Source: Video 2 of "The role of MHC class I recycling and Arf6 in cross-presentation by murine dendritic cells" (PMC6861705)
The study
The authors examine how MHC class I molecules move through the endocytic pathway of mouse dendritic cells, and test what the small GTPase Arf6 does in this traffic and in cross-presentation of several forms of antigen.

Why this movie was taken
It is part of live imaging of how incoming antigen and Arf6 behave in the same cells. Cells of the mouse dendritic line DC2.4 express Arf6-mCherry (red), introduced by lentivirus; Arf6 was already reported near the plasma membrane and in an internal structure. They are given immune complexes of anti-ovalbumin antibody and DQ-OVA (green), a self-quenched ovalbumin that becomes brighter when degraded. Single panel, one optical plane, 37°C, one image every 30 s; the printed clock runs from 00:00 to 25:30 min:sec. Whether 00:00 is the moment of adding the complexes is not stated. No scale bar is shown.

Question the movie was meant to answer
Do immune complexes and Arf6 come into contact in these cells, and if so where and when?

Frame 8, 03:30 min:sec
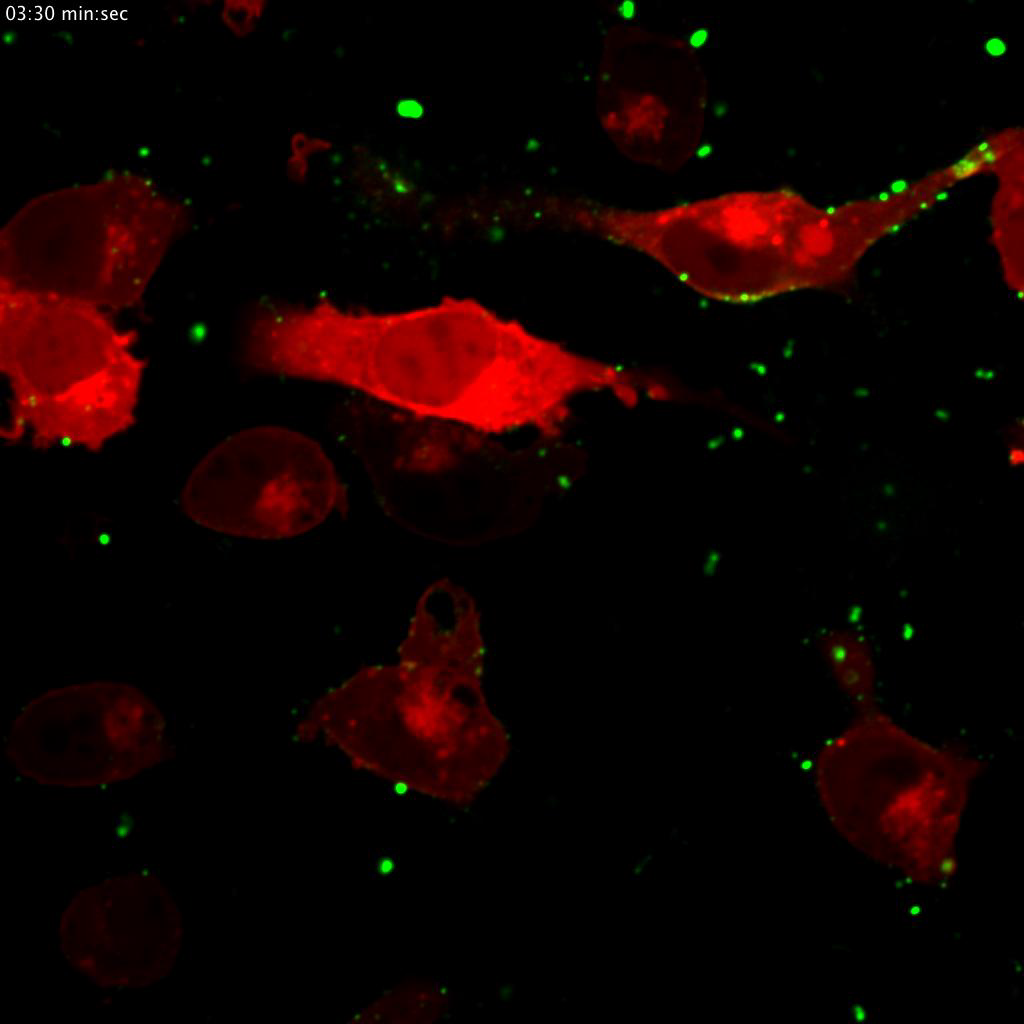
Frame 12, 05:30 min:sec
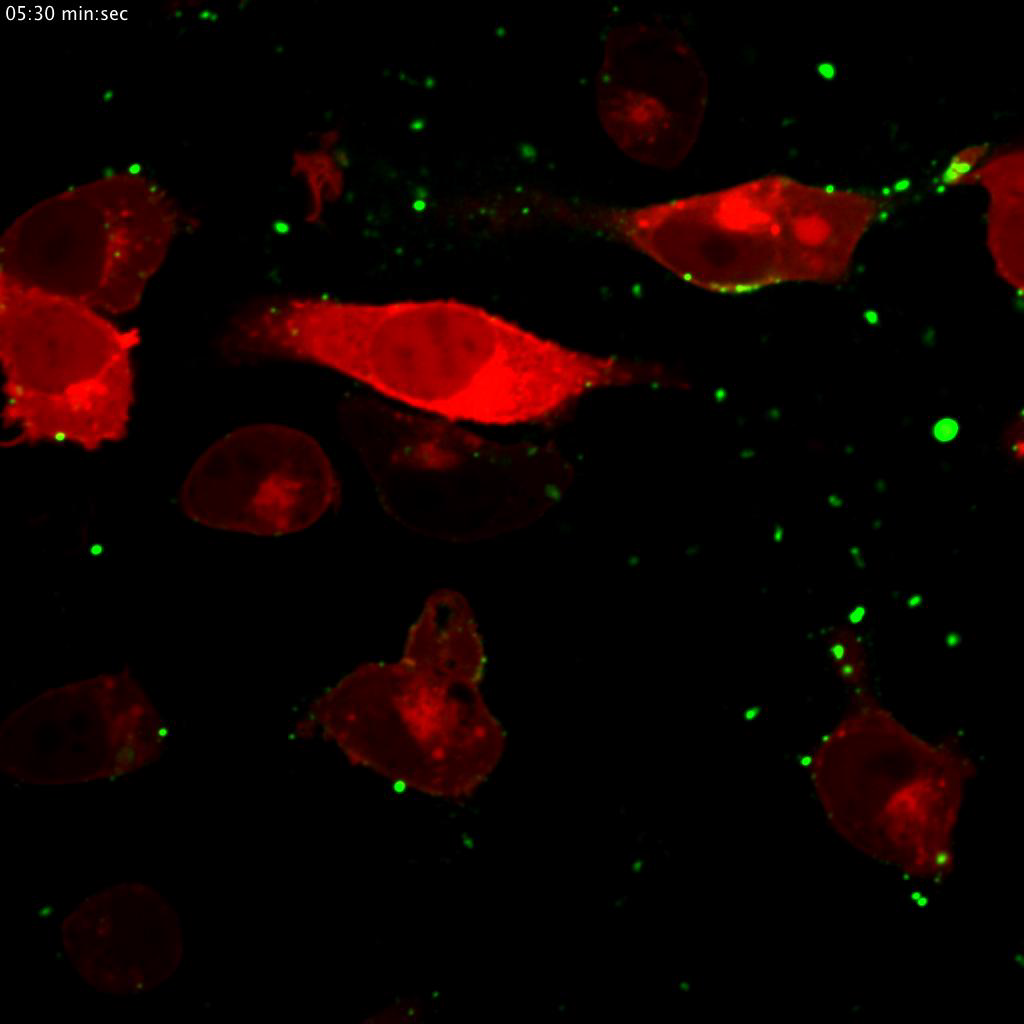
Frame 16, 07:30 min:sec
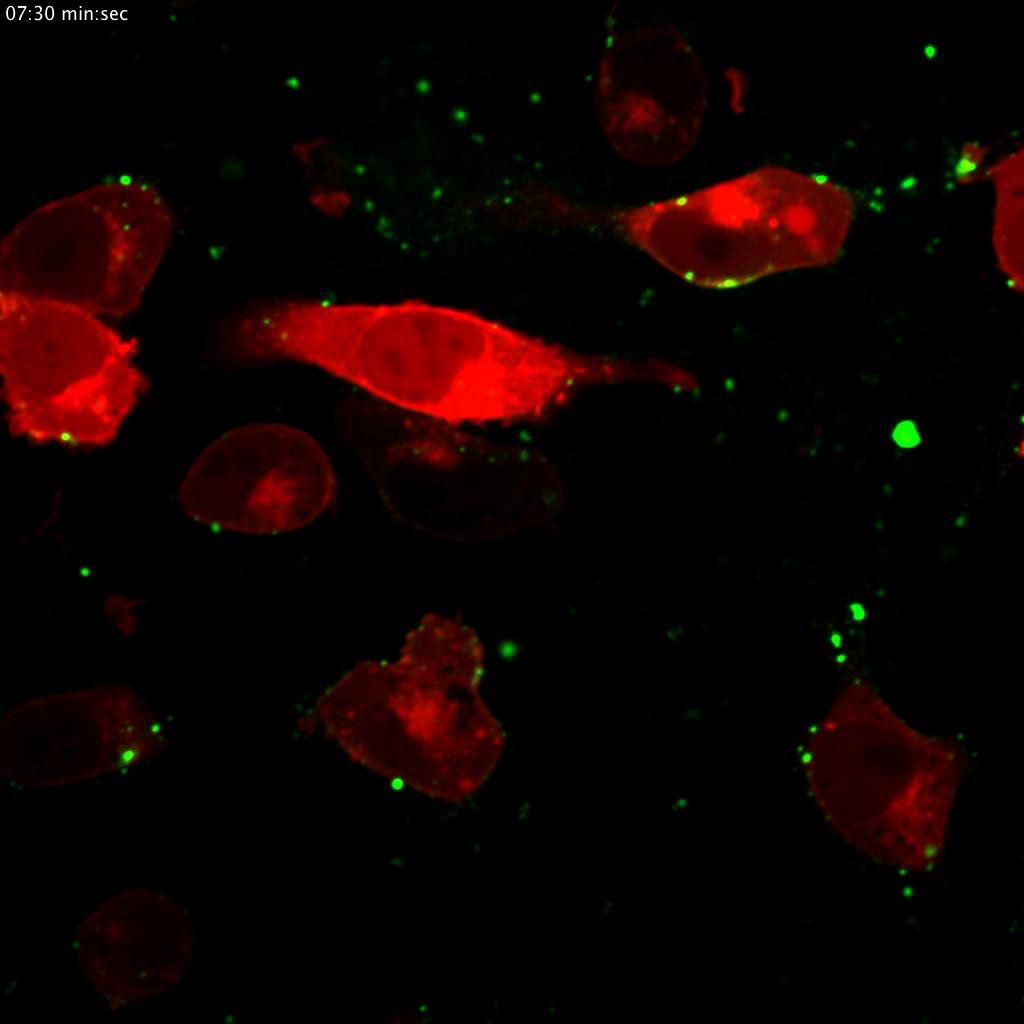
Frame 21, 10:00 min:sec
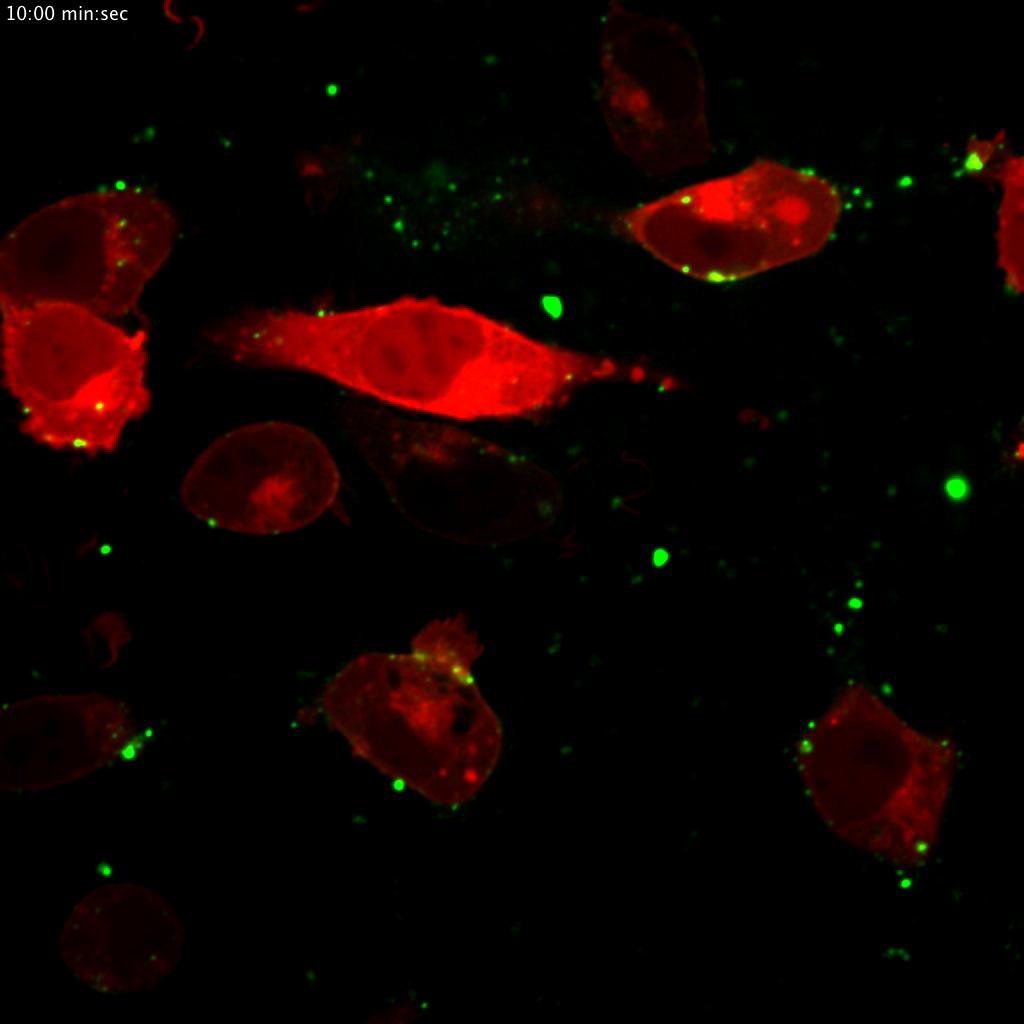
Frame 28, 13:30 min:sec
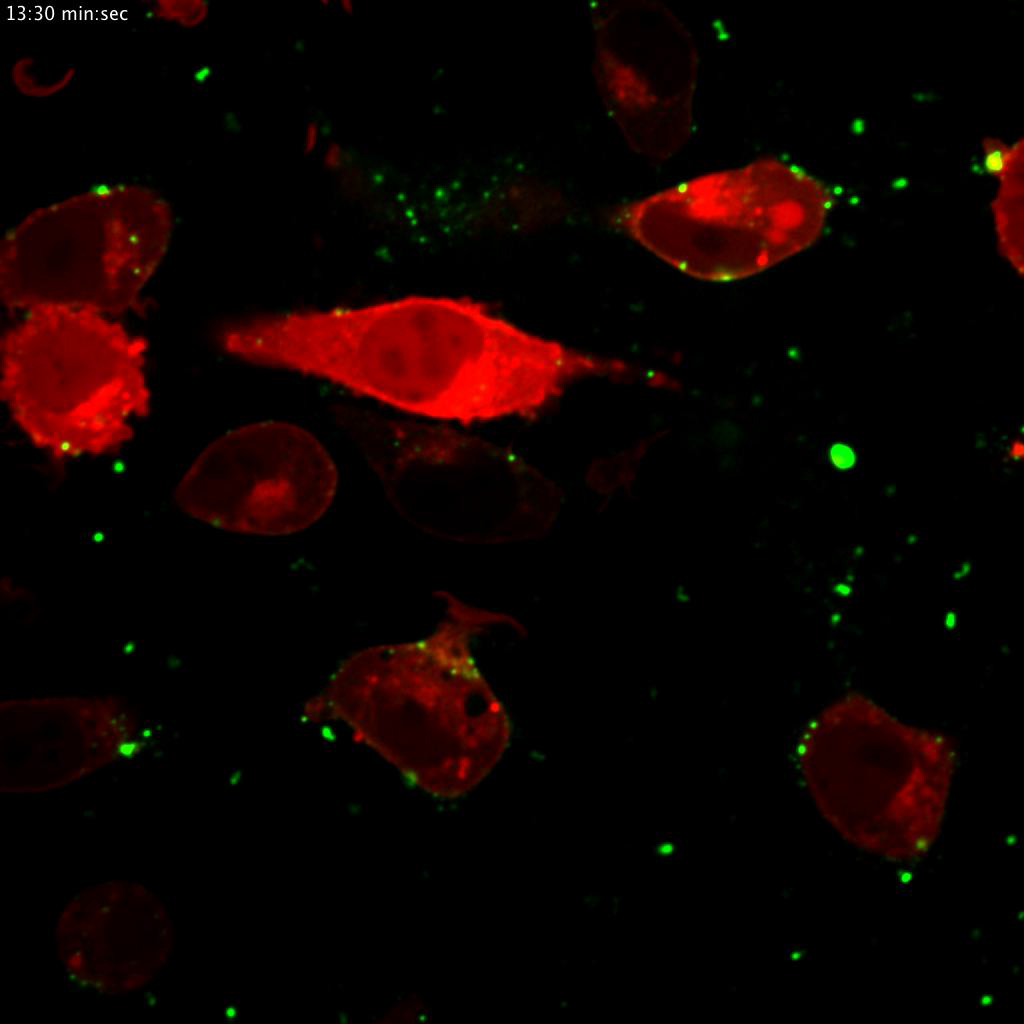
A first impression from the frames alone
Complexes left by a withdrawn process creep away from the cell and merge into a cluster. Frames: after the lower-right cell's process leaves the plane, its complexes stay in a column. The main group then moves slowly and steadily away from the cell body (estimated by eye at several percent of the field height between frames 14 and 41) and becomes a tight bright cluster that holds place to frame 52. The cell body and a fixed cluster at the field edge do not show the same shift, so stage drift is unlikely. Inference: retraction would pull cargo toward the cell, so outward travel needs another explanation. A thin out-of-plane extension may still be growing, or a non-expressing neighbour may be drawing the complexes in, which would be antigen hand-over. Elastic recoil of a released strand is also possible. The notes mention only that complexes were left behind.

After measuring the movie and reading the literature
Stranded antigen clumps gather on a hidden patch
In one place in one movie, antibody-antigen clumps that seem stranded when a dendritic cell's arm leaves view creep about 8 micrometres away from that cell and bunch together, and the follow-on movie shows them on a patch of Arf6-labelled cell material that was not visible before.

Three tests this reading needs cannot be run: imaging in depth, cells in two colours, and blocking actin. Whose material the complexes reach, and what moves them, are therefore untested. The evidence is one event in one field.

What is seen is clear. When the lower-right dendritic cell's process fades around frames 12-14, its immune complexes remain as a column. The brightest moves 77 px, about 8 um on an inferred scale, in 16.5 min, with 0 of 33 steps backward in y. A second follows and catches up, and the vertical spread of green shrinks about threefold by the start of Video 3. A reference cell moves about 1 px vertically, so this is not drift. The first reader's "fixed" edge cluster, however, also travels about 60 px.

The puzzle was that retraction should pull cargo toward the cell. In the first frame of Video 3, 30 s later, a patch of Arf6-mCherry lies under the cluster: local red rises about sixfold while in-plane cells change by at most about 21%. I infer a focus change. The patch is larger than the green objects, changes shape and carries smaller complexes. Red appeared at only 3.1% of random off-cell positions and around 8 of 391 floating complexes. So these complexes probably sit on Arf6+ cell material rather than on an unlabelled neighbour.

Several measurements limit this. Setting aside clock text, only 2 of 7 persistent off-cell objects gained red in Video 3, and one of these only just; the mid-strand spot and two upper-right spots did not. I therefore withdraw any general claim about stranded complexes. Twenty-one new red regions appeared in Video 3, many at known cell edges, and green became only slightly sharper. No convincing red link joins cell and patch.

The pattern of motion suggests a strand drawn apart: far complexes go outward, a middle one moves less, near ones follow the receding cell tip. Two other processes, picked by eye, look similar: the upper-right strand fades in its middle and its distal complexes are drawn to the edge cell, and at top left complexes converge on a broad process. Far lobe of the same cell or second cell remains open.

The source passages and figures read use these videos for the internal Arf6 structure and show another cell. The nearest opened paper, PMC4789268, shows FcgR-IgG clusters gathering centrally on one macrophage; what is left as new is a single case of gathering away from the visible cell.

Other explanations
1. Non-expressing neighbour. For: green clusters without red in V6 suggest unlabelled cells. Against: destination is Arf6+; an unlabelled cell overlapping the patch is not excluded. About 7%.
2. Second Arf6+ cell (hand-over). For: patch about 150 px (16 um) from the cell tip, no proven red link, shape changes on its own; the upper-right strand ends at a neighbour. Against: about 7 x 5 um, no nucleus seen, spots still lie between it and the cell. About 35%.
3. Passive elastic recoil alone. For: near and far spots move oppositely. Against: steady motion, 0-5 px per frame for over 15 min, and convergence from above. About 8%.
4. Actin-driven surface flow toward the hidden body. Not tested; compatible with the main reading. About 0.5 um/min is slower than the 2.2 +/- 0.8 um/min for virus on HeLa protrusions, which speaks mildly against it.
5. Stage drift: excluded.
6. Turnover of complexes: unlikely, continuous tracks, though A needed two linked segments (frames 14-32, 33-52).
7. Focus change making apparent motion: cannot give a 77-px lateral track; the abrupt change follows the motion.

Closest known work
Nearest opened: PMC4789268 (passages): in macrophages FcgR-IgG microclusters form at the advancing edge, then move back and gather centrally. Same: Fc receptor ligand gathered on a cell surface. Differs: supported bilayer, TIRF, one identified cell.
PMC2518865 (opened, passages): HPV-16 particles move along filopodia and retraction fibres toward the cell body with actin retrograde flow. Same: bound particle moving steadily on a thin process. Differs: virus, HeLa, about four times faster, destination cell known.
Not opened, search openings only: PMC5788888, PMC9373810 (reviews on nanotubes and antigen transfer), PMC11473597 (migrasomes).
Left as new: one example of immune complexes moving away from the visible dendritic cell to a separate Arf6+ patch.

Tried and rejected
Stage drift. Red around the complexes before frame 53: compression rings, not used. Automatic tracking of the edge cluster failed (NaN); replaced by kymograph and crops. Pure display-gain jump: rejected, in-plane cells change too little. My earlier general lesson, that complexes looking extracellular are on hidden cells: dropped, since only 2 of 7 off-cell persistent objects gained red. A red link between cell tip and patch: not shown. Searches for complexes crossing parting bridges between dendritic cells found only reviews or unrelated work.

